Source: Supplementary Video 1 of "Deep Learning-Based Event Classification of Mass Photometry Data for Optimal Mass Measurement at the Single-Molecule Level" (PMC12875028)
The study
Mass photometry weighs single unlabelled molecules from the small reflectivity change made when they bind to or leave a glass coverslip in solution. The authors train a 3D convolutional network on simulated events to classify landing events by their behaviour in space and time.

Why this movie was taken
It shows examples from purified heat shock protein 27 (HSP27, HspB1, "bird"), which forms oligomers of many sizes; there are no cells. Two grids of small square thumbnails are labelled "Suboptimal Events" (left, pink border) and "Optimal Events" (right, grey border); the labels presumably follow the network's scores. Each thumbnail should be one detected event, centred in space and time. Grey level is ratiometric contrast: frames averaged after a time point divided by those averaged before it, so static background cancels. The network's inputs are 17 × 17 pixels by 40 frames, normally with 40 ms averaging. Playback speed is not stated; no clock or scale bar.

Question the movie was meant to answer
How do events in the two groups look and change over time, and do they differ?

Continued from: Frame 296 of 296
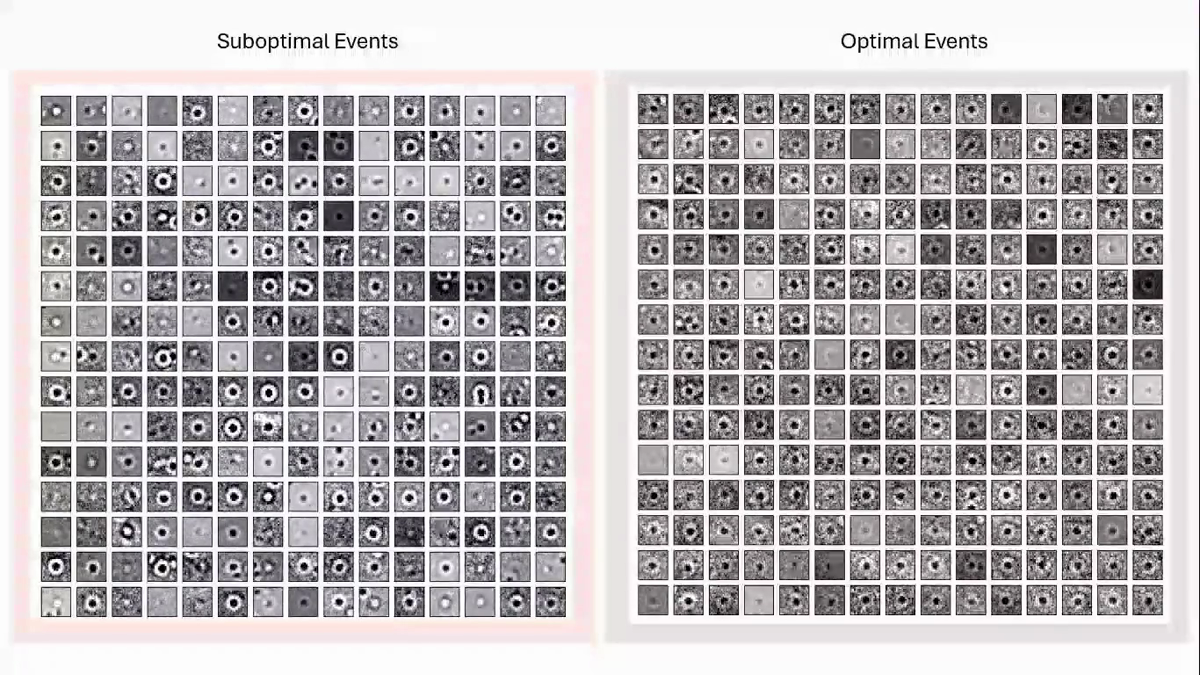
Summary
HSP27 oligomers from solution stick one at a time to the glass, where their interference with reflected light darkens a spot in proportion to mass. The contrast compares "after" with "before", so an abrupt, stationary landing should appear as a spot that grows, peaks and cancels while the particle stays bound. A particle that leaves gives a bright spot.

Optimal particles follow the stationary pattern nearly in unison, presumably because clips are aligned on landing: speckle at frame 1, central spots by 7, strong rings at 10–23, speckle by 26. Suboptimal sites already hold dark or bright spots at frame 1. By 20 most are ringed and dark, but about a quarter have bright centres. They fade mostly between 24 and 29, leaving broken rings, pairs and bright centres.

The clips then replay. Suboptimal sites restart at 36, 78, 118, 154, 195, 231 and 272; optimal sites at 37, 73, 114, 150, 191, 227 and 268. The movie therefore shows one set of events about seven and a half times, with no new molecules or oligomer exchange between passes, and stops mid-event at 296.

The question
The movie answers this partly. The groups clearly differ as populations. Nearly all of the 225 optimal particles give one centred, ringed spot that rises and falls together (frames 1–26; again 161–181), with no bright reversal above speckle at 186. Suboptimal sites vary in timing, position, polarity and neighbours (1, 20, 186).

The groups do not differ in median landing time. The apparent suboptimal lag of about four frames in most passes is a playback offset: it almost vanishes when the clips restart together (frames 36–65), and landing signals appear 10–11 and 11–13 frames after each group's own restart.

Individual frames do not separate the groups: at frame 20 many suboptimal spots look as clean as optimal ones, and some optimal sites have edge neighbours. Without scores, masses or known truth, the movie cannot show why each event was graded, or that optimal events weigh more accurately.

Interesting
First, optimal centres almost never turn bright as they fade (frame 186), suggesting that these oligomers stay bound beyond the averaging window. I am fairly confident within the clip, but selection could explain it. Longer raw recordings on different glass coatings would give residence times.

Second, several suboptimal sites go from dark to bright at the same place (frames 1–20; 156–180), which looks like brief visits: landing, then release. Elsewhere dark and bright spots lie side by side, as a hop would give, though an oligomer splitting on the glass is possible. Release or movement is likely; splitting is a guess, but another protein, lactate dehydrogenase, is reported to dissociate after adsorbing to a perfluoroalkane-coated surface (PMC9650645). Tracking would test whether lost and gained contrasts balance; crosslinked HSP27 should not split.

Third, optimal spots stand above their own speckle to different degrees as they rise (frame 84). Heavier oligomers may be present; confidence is low, because peaks exceed the display range in most tiles and rise and fade times do not support it. If lighter or more weakly bound oligomers leave sooner, filtering could skew the apparent distribution. Comparing calibrated masses of accepted and rejected events, using known oligomer mixtures and dimer-favouring mutants, would test this.

